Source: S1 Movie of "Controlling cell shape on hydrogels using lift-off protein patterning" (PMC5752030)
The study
The authors print extracellular matrix protein in defined shapes on soft polyacrylamide gels, using either photoresist lift-off patterning (LOP) or microcontact printing, compare the two methods, and culture dog kidney epithelial cells (MDCK type II G) on the gels.

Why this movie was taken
It shows single MDCK cells on LOP gels of 25 kPa stiffness; companion movies show cell pairs and the other printing method. Cells were seeded 16 h before imaging. The three rows are three separate acquisitions. By the caption's order, the columns are: left, fluorescent gelatin marking the protein pattern (a square frame; Alexa Fluor 568 gelatin mixed with collagen I); middle, phase contrast for the cell outline; right, LifeAct-GFP, which labels actin structures. All are shown in grey. 40x air objective, one frame every 5 min, clock at upper left running from 0 to 90 min. Scale bar 45 µm. The caption calls these single cells; nothing printed in the frames confirms the cell number.

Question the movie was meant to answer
How do the outline and actin of single cells relate to the protein pattern over time?

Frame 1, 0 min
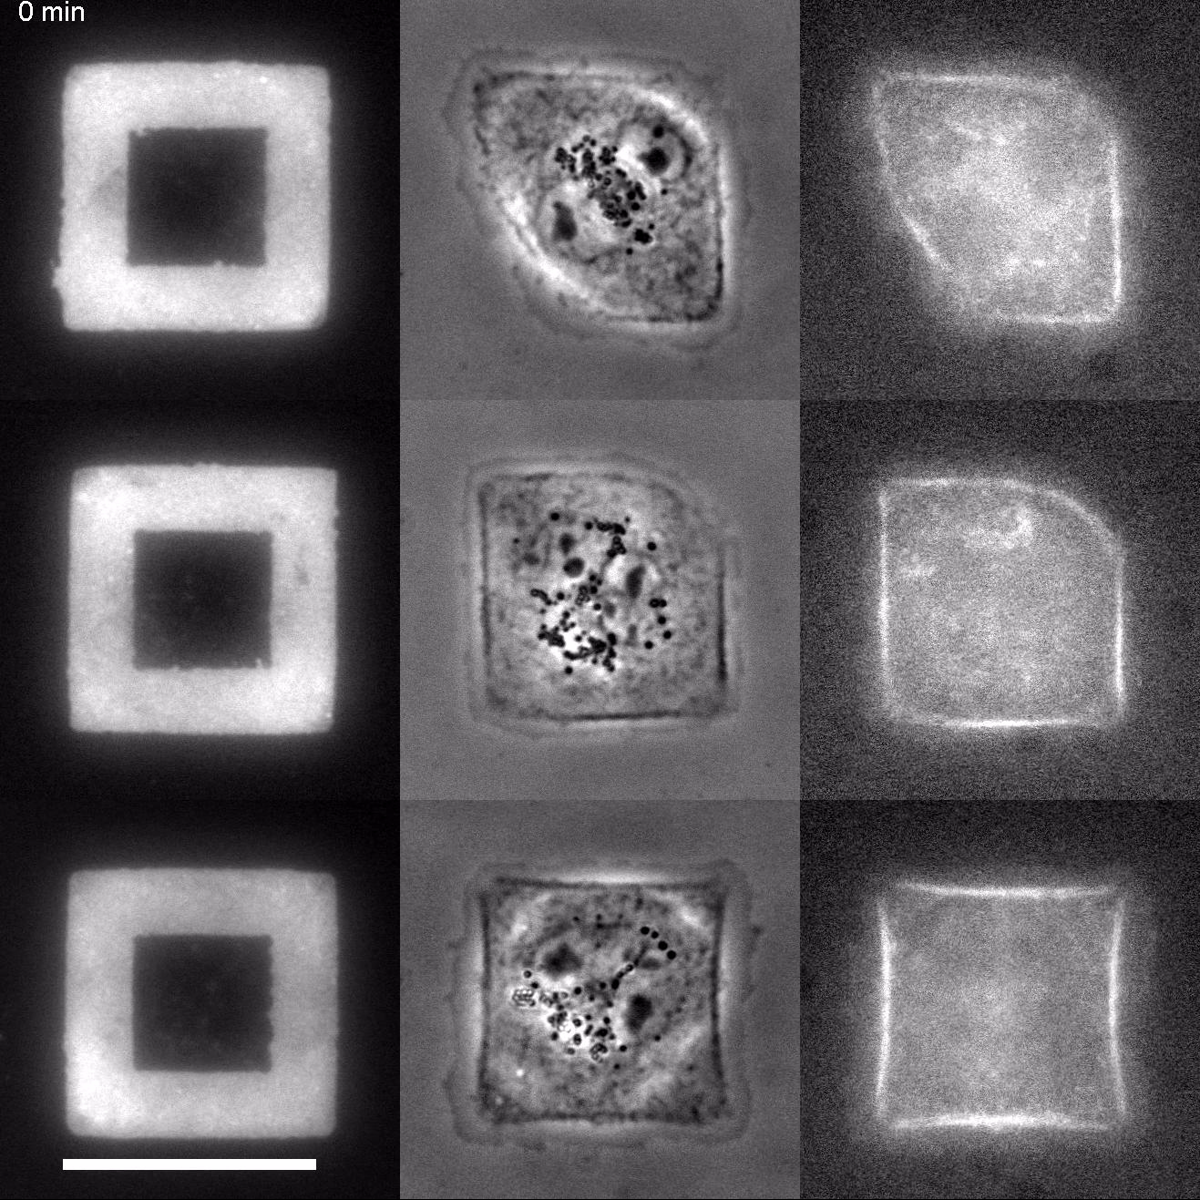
These MDCK epithelial cells are balancing adhesion against actomyosin tension on a 25 kPa gel. From other work, integrins bind the gelatin and collagen and connect through focal adhesions to actin, and myosin II pulls on peripheral actin bundles while branched actin pushes thin lamellipodia outward. A printed protein frame restricts where adhesions can form, so the movie asks whether outline and actin settle onto that shape or keep changing within it.

After 16 h, all three cells have spread across the protein-poor centre, and LifeAct concentrates in cables at their periphery, but they fill the frame to different extents. The bottom cell reaches all four corners, with cables bowing slightly inward, as expected of contractile bundles anchored at corners. The middle cell holds three corners and rounds off the fourth. The top cell leaves one corner largely bare, bridged by an oblique actin-rich edge, and rounds the opposite one. Cables lie just inside the protein border, while phase contrast shows a thin, irregular fringe beyond them, probably lamellipodium, though a phase halo contributes.

The top cell has two clear nucleus-like areas and no actin-marked junction between them; it may be binucleate, but two cells cannot be excluded. One frame cannot show whether incomplete filling reflects retraction or unfinished spreading.

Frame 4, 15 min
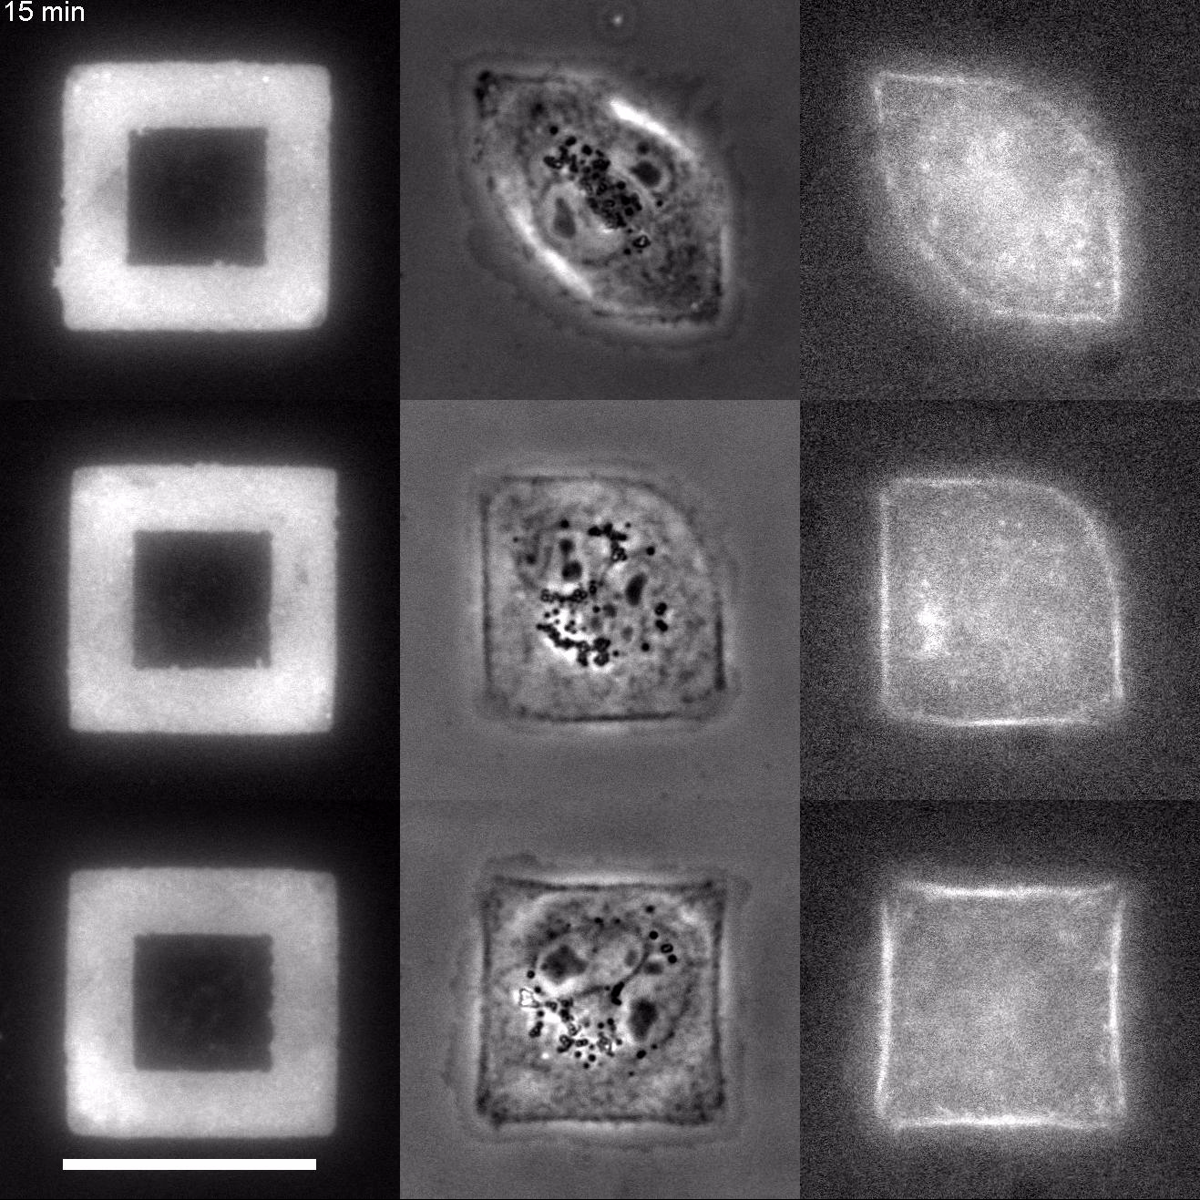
The top cell is remodelling toward one diagonal of the frame. Its thick body narrows into a lens between two held corners, mainly because its rounded corner draws in by a further 3 µm or so, while the flank facing the bare corner shifts little. Both free flanks thicken in phase by 15 min, and a thin fringe still reaches toward the bare corner. The straight actin cable bridging that corner fades into a weaker, outward-curving edge, and the cables along the two sides that meet at the rounded corner fall to about half their starting contrast or less. Loss of cable tension, with thin protrusion continuing, could explain this, though focus may add to the dimming. The narrowing body argues against simple unfinished spreading.

The middle cell keeps its three corners and its rounded fourth. Its internal actin-rich patches are short-lived: the one near the rounded corner thins to a streak at 5 min and is gone by 10 min, while one near the opposite side strengthens at 5 min and persists. These may be dorsal ruffles or clustered cortical actin.

The bottom cell stays pinned at four corners with bright peripheral cables in place, suggesting adhesion and tension are nearly balanced. The same frame therefore supports both stable and changing shapes.

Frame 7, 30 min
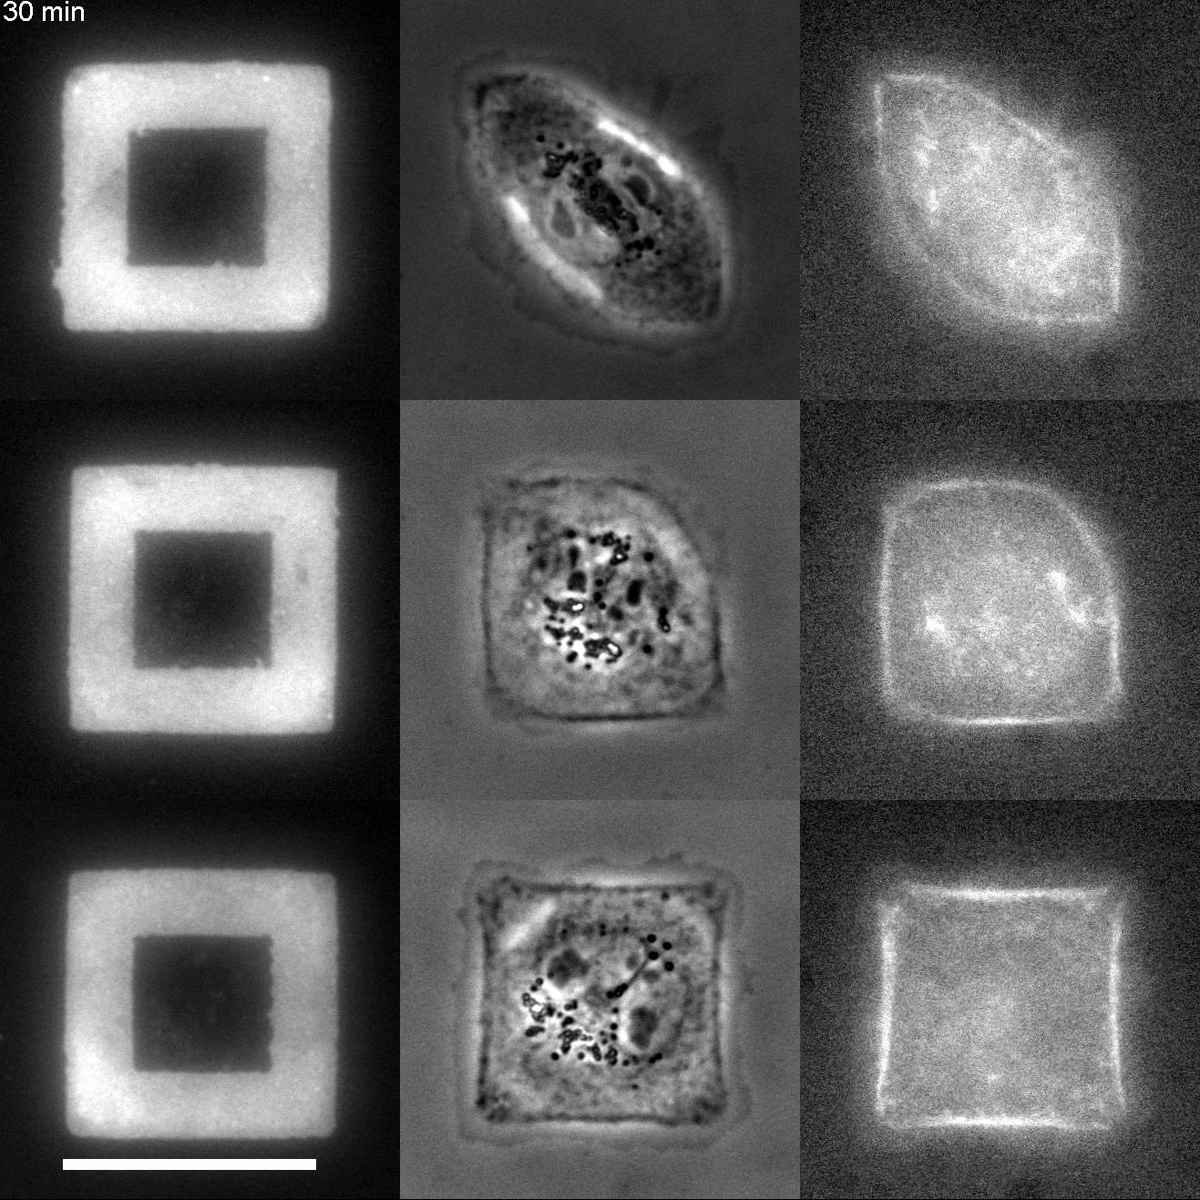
The middle cell is now loosening its actin from corners it had held. The LifeAct cable at the corner next to its rounded one is sharp until about 20 min, starts to round by 25 min and is clearly curved by 30 min, and the corner diagonally opposite the original rounded one softens too. Phase still shows a thin fringe out toward the corner, so the contractile edge seems to pull inward while thin membrane stays on the protein. Weakened corner adhesions or a local rise in tension could both do this. A new actin patch builds near the opposite flank from about 20 min, so the internal patches keep turning over.

The top cell narrows further along its diagonal as its initially rounded side keeps retreating, by about 4 µm in 15 min. That flank flattens toward a chord, a thin LifeAct line appears along it from 25 min, and dark thin remnants, probably retraction fibres, lie on the protein it has left. The flank facing the bare corner stays gently bulged. Inner actin patches brighten, while both end corners hold.

The bottom cell keeps its cables on four corners, but a phase-bright ridge sharpens behind one corner, probably its thick body drawing back from a flatter margin, as along the top cell's flanks. Inside another corner a LifeAct ring about 5 µm across appears at 20 min and fades within 10 min, probably a dorsal ruffle or a closing membrane cup.

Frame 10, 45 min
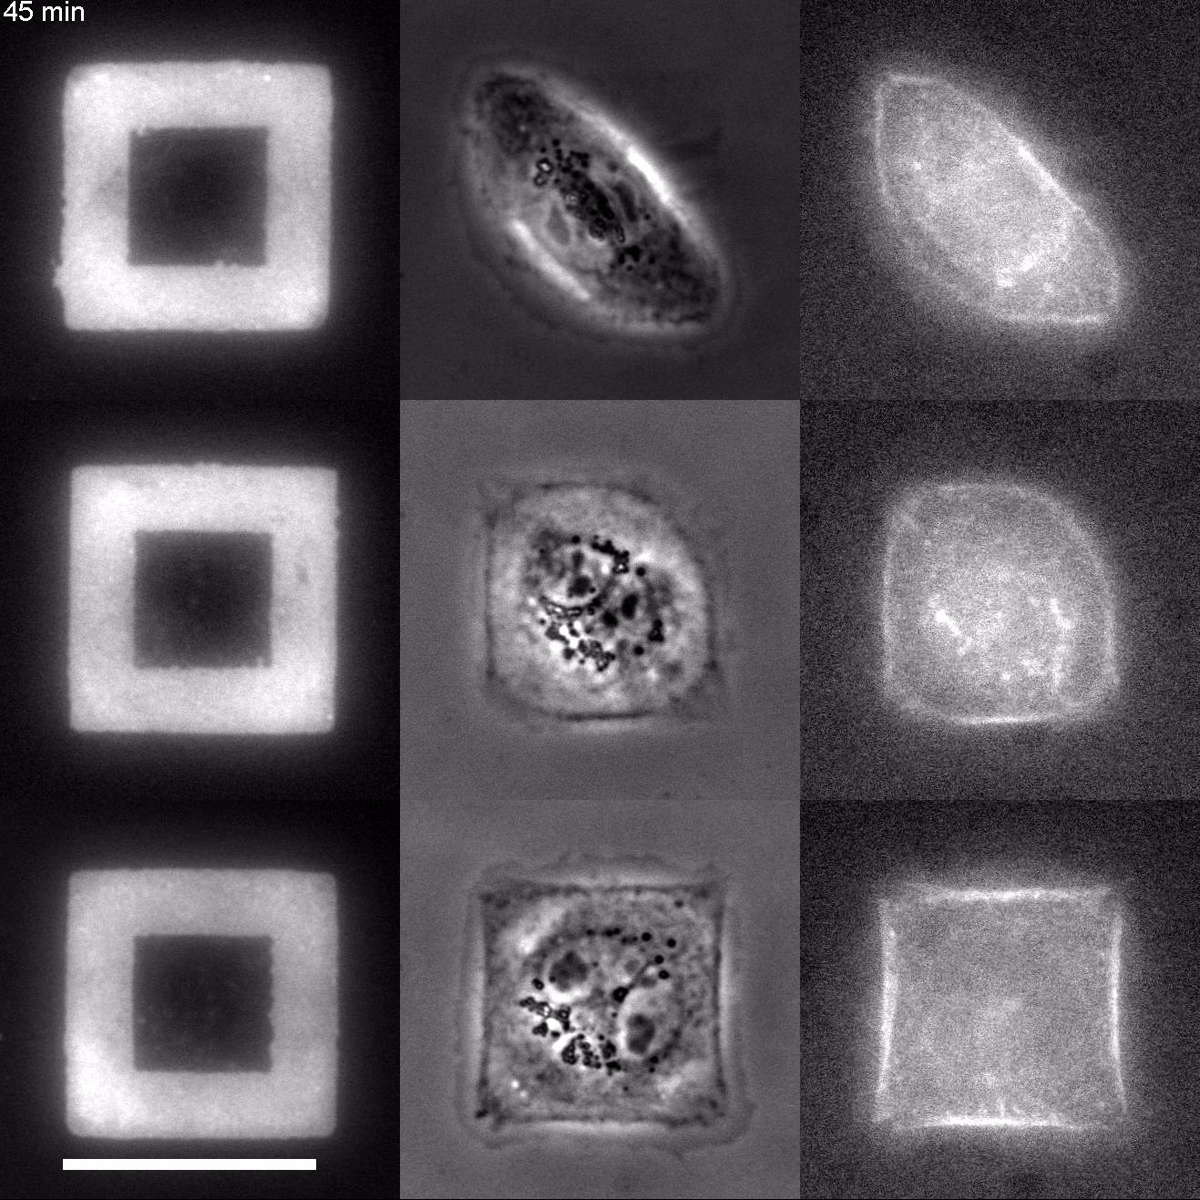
The top cell is tensing the flank on its initially rounded side. This flank retreats about another 4 µm and becomes a nearly straight chord, and a LifeAct segment brightens along it from 40 min to a clear line at 45 min, probably fresh actomyosin assembly, though protrusive actin could contribute. The flank facing the corner that was bare from the start is still bulged and only weakly lined with actin, so the two free sides now differ in tension. From 35 min an actin-rich band also gathers across the cell near one held end, whose own corner becomes blunter.

The middle cell's thick body becomes rounder while thin fringe remains at the corners, and its peripheral actin looks weaker along several sides. Its two inner patches lengthen into streaks by 45 min. One runs just inside a flank toward a rounded corner, so these look less like brief ruffles and more like cortical folds or new bundles where the thick body draws inward.

The bottom cell keeps its four-cornered cables while its phase-bright ridge softens, so its height probably changes reversibly without loss of the actin frame.

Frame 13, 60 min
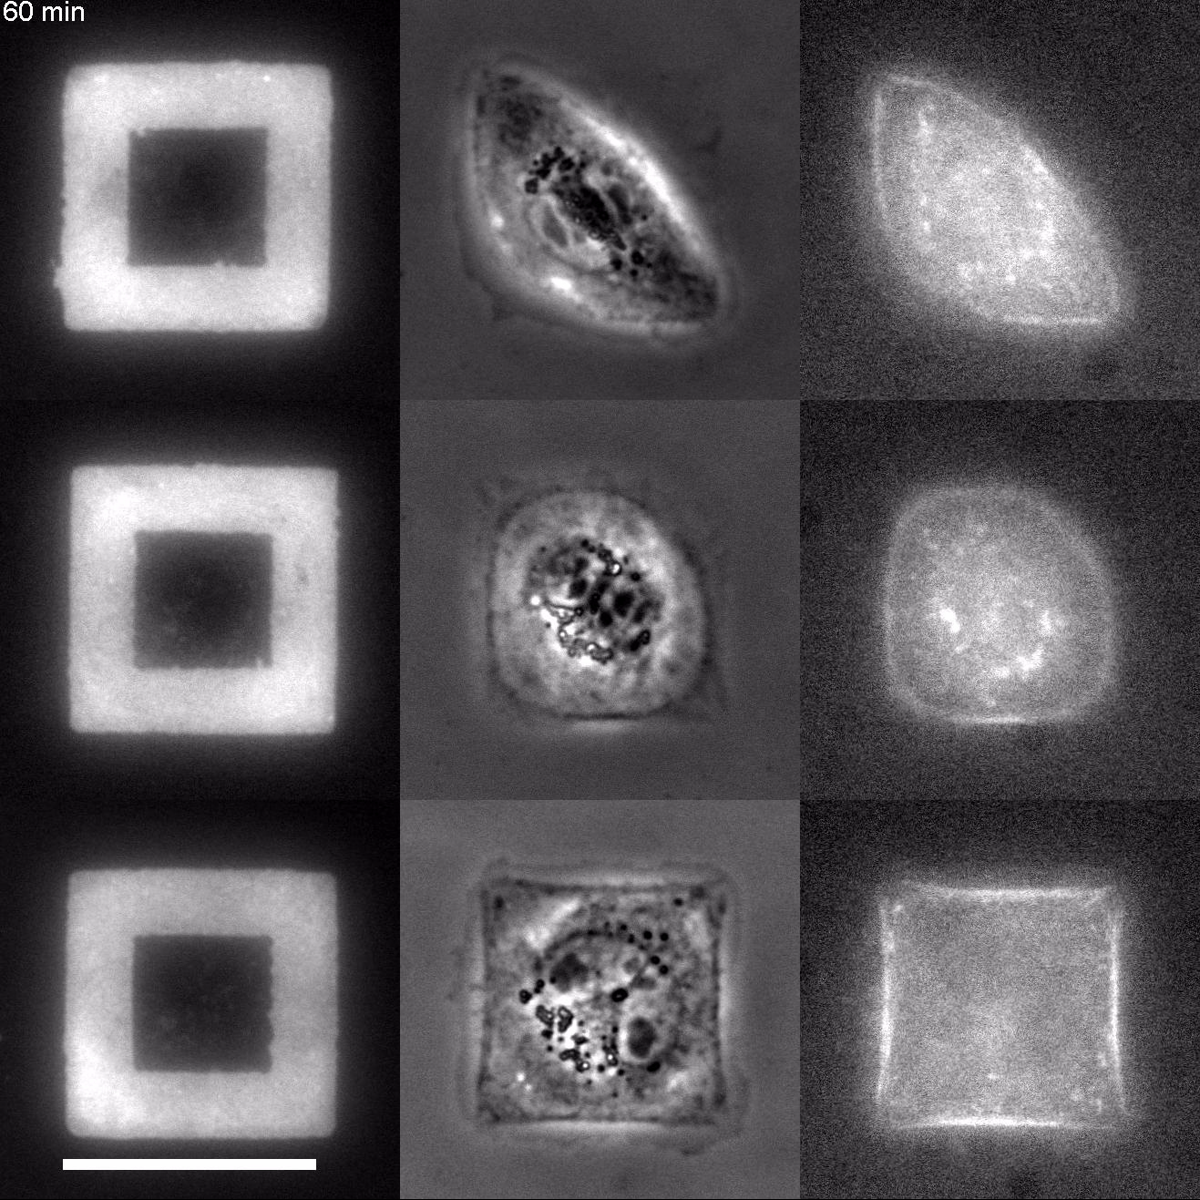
The middle cell has now rounded away from all its corners, so this is more than local loss of one corner. Its thick body draws inward while thin remnants, probably residual lamella or retraction fibres, stay on the protein, and its actin-marked footprint is about a fifth smaller than at the start. LifeAct weakens around most of its edge, leaving one clear cable along a single straight side, as expected if tension is no longer anchored at corners. One inner streak branches and reaches toward that cable at 55 min, then the streaks break up into bright clusters by 60 min, which fits cortical actin gathering as the cell shortens. The nuclear area still shows distinct dark nucleoli, which argues against mitotic rounding at this stage.

The top cell begins to spread on one side only. From about 55 min its flank swells toward the corner that was bare from the start, and the phase-bright ridge there breaks into spots. The transverse actin band and the bright segment on the opposite flank fade, yet that flank, across the initially rounded corner, stays nearly straight and stops retreating.

The bottom cell keeps its four-cornered cables, although its outer fringe narrows along one flank by 60 min, so protrusion can change while the contractile frame holds.

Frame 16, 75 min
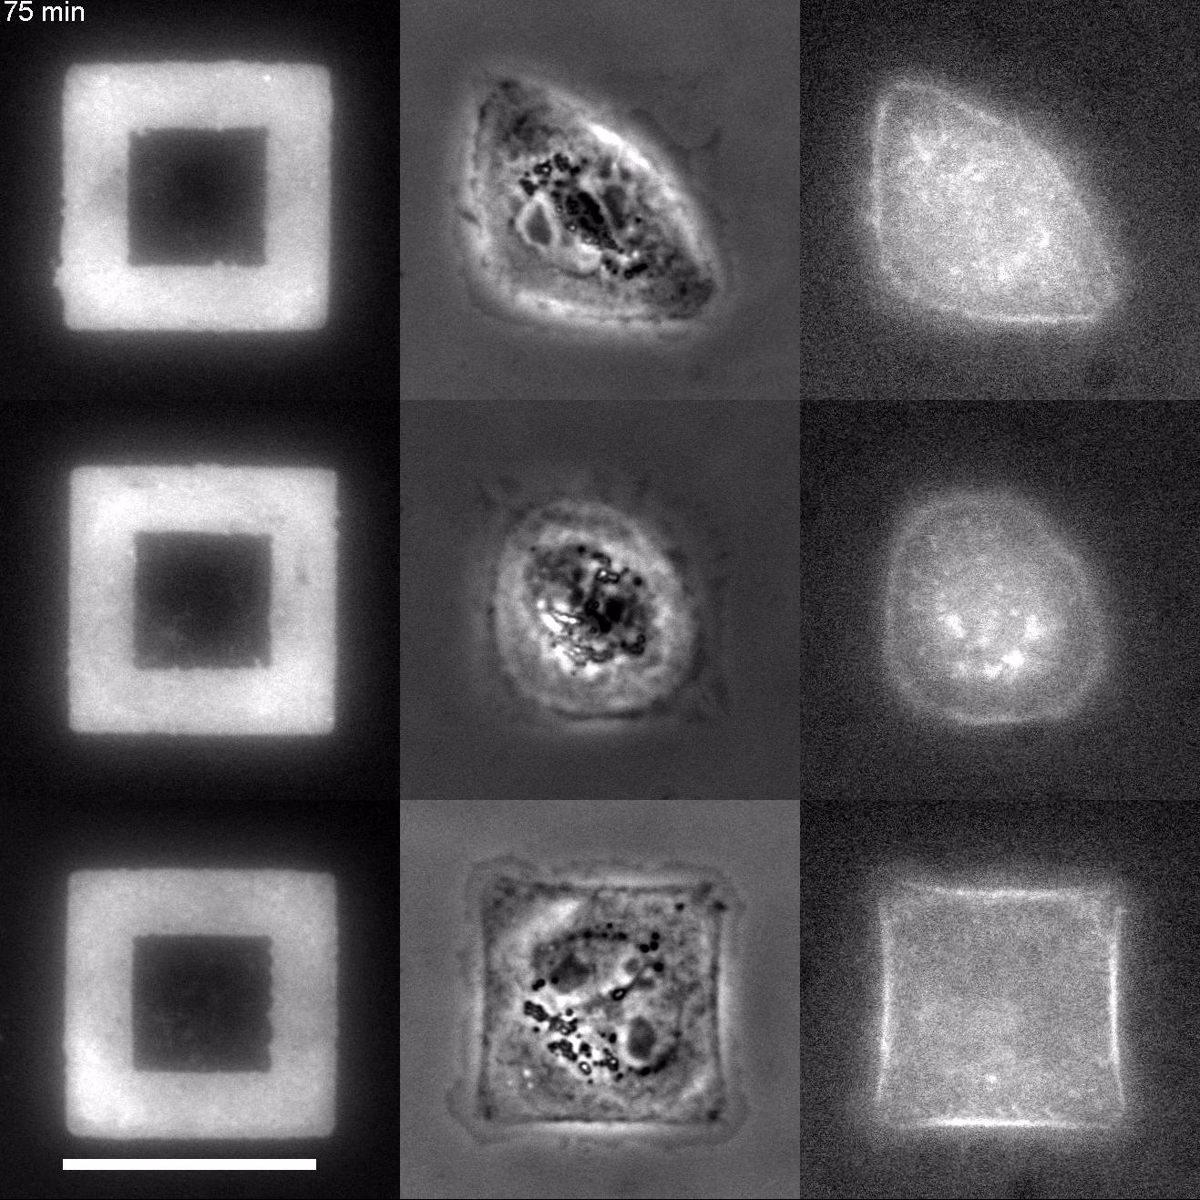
The top cell is spreading into the corner it had left bare at the start. Its swelling flank advances steadily, closing the gap to that corner by about 2.5 µm in 15 min, though the corner stays rounded. The phase-bright spots there fade as that margin flattens, and LifeAct lines the two sides meeting at this corner, most clearly along one straight cable. Probably protrusion makes new adhesions first, and actomyosin then straightens between them. The opposite flank still cuts across the initially rounded corner, and both held ends draw back slightly. The cell's actin-marked area hardly changes, so it is shifting territory rather than recovering lost area.

The middle cell keeps rounding. Its thick body shrinks further and its last straight side bends, as that side's LifeAct cable weakens by 75 min. The inner actin clusters persist and gather nearer each other, while thin remnants stay at the corners. Continued contraction after adhesion loss fits; in detaching HeLa cells, partial loss of adhesion itself triggers actomyosin remodelling that promotes further release (PMC10165398). Mitotic entry remains unproven.

The bottom cell keeps its four-cornered cables while its fringe widens again, especially at the corners, so the earlier narrowing was reversible protrusion.

